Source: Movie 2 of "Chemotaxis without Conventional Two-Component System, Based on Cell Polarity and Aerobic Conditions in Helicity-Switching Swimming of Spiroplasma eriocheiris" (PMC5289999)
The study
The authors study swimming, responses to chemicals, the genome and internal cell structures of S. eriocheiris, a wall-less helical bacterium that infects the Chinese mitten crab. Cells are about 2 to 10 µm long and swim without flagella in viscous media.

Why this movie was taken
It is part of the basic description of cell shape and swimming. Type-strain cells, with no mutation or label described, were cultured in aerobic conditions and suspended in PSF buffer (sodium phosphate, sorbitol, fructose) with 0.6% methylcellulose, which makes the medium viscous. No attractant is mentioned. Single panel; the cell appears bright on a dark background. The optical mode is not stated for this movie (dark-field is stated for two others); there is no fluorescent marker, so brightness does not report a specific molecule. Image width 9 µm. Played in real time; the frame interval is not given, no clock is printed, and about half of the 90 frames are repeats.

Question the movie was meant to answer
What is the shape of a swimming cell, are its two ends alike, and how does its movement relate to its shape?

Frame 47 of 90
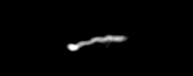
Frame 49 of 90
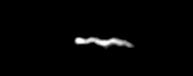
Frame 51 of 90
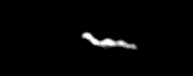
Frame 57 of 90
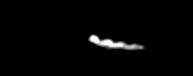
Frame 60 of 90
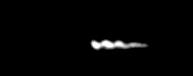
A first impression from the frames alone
The bright half-turns reverse their slant, a possible readout of switched handedness. Seen: in frames 44-46 the brighter body segments slope one way, more steeply than the body axis, with dimmer connectors between them. In frames 55-62 the brighter segments slope the opposite way, and this remains visible in 60-62 when the axis is nearly level, so body tilt alone does not explain it. The change falls across frames 47-51, when a large bend passes rearward. Established knowledge: when optics favour the near or far side of a helix, the slant of the bright half-turns depends on handedness. Inference: the notes say handedness is hidden, but uneven brightness may partly reveal it, and the body may have changed handedness here. A shift of focus from one side of the helix to the other would give the same reversal, and the body brightens at the same time.

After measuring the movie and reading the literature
Bright coil segments change their lean repeatedly
In one swimming corkscrew bacterium the bright parts of the coils lean one way and later the other, several times; the known switching of coil direction could cause this, but the test for it in a second movie came out against it, and focus, tilt or bright lumps on the cell explain it as well.

Spiroplasma swims by switching the handedness of its coil: a boundary, the kink, starts at the tapered end and runs to the rear. The source paper says so, and a 2018 dark-field study labels alternating right and left helicity in a single swimming cell. The question here is narrower: does the uneven brightness of the coils in Movie 2 reveal that switch?

The control that would support it came out against it. Movie 3 has a longer cell with clear bends. Slant was opposite on the two sides in 50% of 96 sharply bent frames, not clearly more often than in gently bent ones, and the two halves of the cell had opposite slant less often than a time-shifted baseline (37% against 46%). Not every bend there need be a kink, so this weakens the idea without disproving it. Imaging at two focal planes, the decisive test, cannot be done on this file.

What is seen is one cell. Relative to the local axis, bright segments lean up to the right in frames 44-46 (+0.32) and the other way in 60-62 (-0.47), while the body is nearly level, so its tilt in the image is not the cause. Frames 55-59 do not show the opposite slant; there the bright spots sit on wave crests. The named windows are not significant on their own (p=0.10 and 0.13).

The change is also not a single event. The slant alternates over frames 25-90, in windows chosen after looking. Slant and crest brightness tend to change together (r=-0.57, two-sided p=0.027), with a joint flip in 5 of 8 slant changes. In synthetic helices, changing focus flips mainly the slant, out-of-plane tilt flips mainly the crest signal, and handedness flips both. That first looked like support. But a coil of constant handedness whose wave slides half a turn past bright lumps fixed on the body flips both as well, and crests do slide past lumps at frames 49-51 and 62-66. The joint relation is absent in Movie 3 (r=0.03). A front-to-rear boundary is only suggested (two-sided p=0.12-0.20), and at the transition the reader named the front did not lead.

I therefore accept a partly confirmed, repeated change of slant in one cell and leave its cause open: helicity alternation about 35%, focus and tilt about 35%, lumps and imaging effects about 30%. Absolute handedness cannot be read. If the first is right, the biology is already published, and only a brightness index that failed its control would be new.

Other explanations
1. Focus side and out-of-plane tilt changing as the cell reorients, with no role for handedness (about 35%, equal to the best explanation). For: one-handed synthetic helices give either sign of slant with focus and either sign of crest with tilt; in-plane axis swings from +14 to -11 deg over frames 46-51, so depth change is plausible. Against: either alone flips mainly one index, whereas both tend to flip; no link to brightness.
2. Lumps fixed on the body or in the lab, with the helical wave sliding past them, plus saturation, compression and noise (about 30%). For: a half-pitch slide flips both indices with one handedness; at 49-51 and 62-66 crests moved while brightness lumps barely moved; a fixed lab-x pattern accounts for 0.39 of brightness variance, with no null computed; saturation and frame-48 striping. Against: over frames 51-64 crests moved about 11.5 px and lumps about 9.5 px together, keeping phase, where fixed body lumps should lose phase.
3. In-plane body tilt alone: rejected.
4. Oblique illumination favouring one absolute segment angle: not supported; brightness against absolute angle differs between windows.

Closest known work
Nearest: PMC6244147 (opened, passages), Sci Rep 2018. Dark-field, single spiroplasma in 1% methylcellulose; Fig. 9 labels R and L helicity alternating with orientation plateaus, period about 1 s. Same: alternating helicity in a swimming cell. Differs: 10 frames per second, authors' own helicity call, whose readout I did not find in the passages returned.
PMC9710875 (opened, passages): cell images straightened and coloured by handedness frame by frame, in phase contrast; shown for reconstituted syn3Bsw.
PMC8432965 (opened): left- and right-handed parts of a swimming cell marked in phase contrast; cites Nakane et al. 2020, which my search did not return.
PMC9663586 (opened): dark-field kink series in S. citri with a helicity shift.
PMC13310574 and PMC13310577 (opened): review and helicity marking.
What is left as new: only the slant/crest brightness index as a single-plane readout, and it failed its control.

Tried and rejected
In-plane tilt as cause. Total brightness as driver (r=0.05, p=0.81; in-plane tilt r=-0.34, p=0.19). Fixed oblique illumination. A single reversal at 47-51.
Results against the handedness reading: Video3 bends, halves and slant-crest relation; lump-slide synthetic giving the same joint flip; 3 of 8 slant changes without a joint crest flip; front not leading at frames 49-51; travelling boundary not significant; window nulls. A first shift test for front-leads-rear gave fraction 0, but observed 3.62 against null sd 2.46 is only 1.5 sd, so I do not rely on it. Some Video3 frames (207-211, 35-39) show opposite slants across a bend, but they are picked examples from a null overall result.

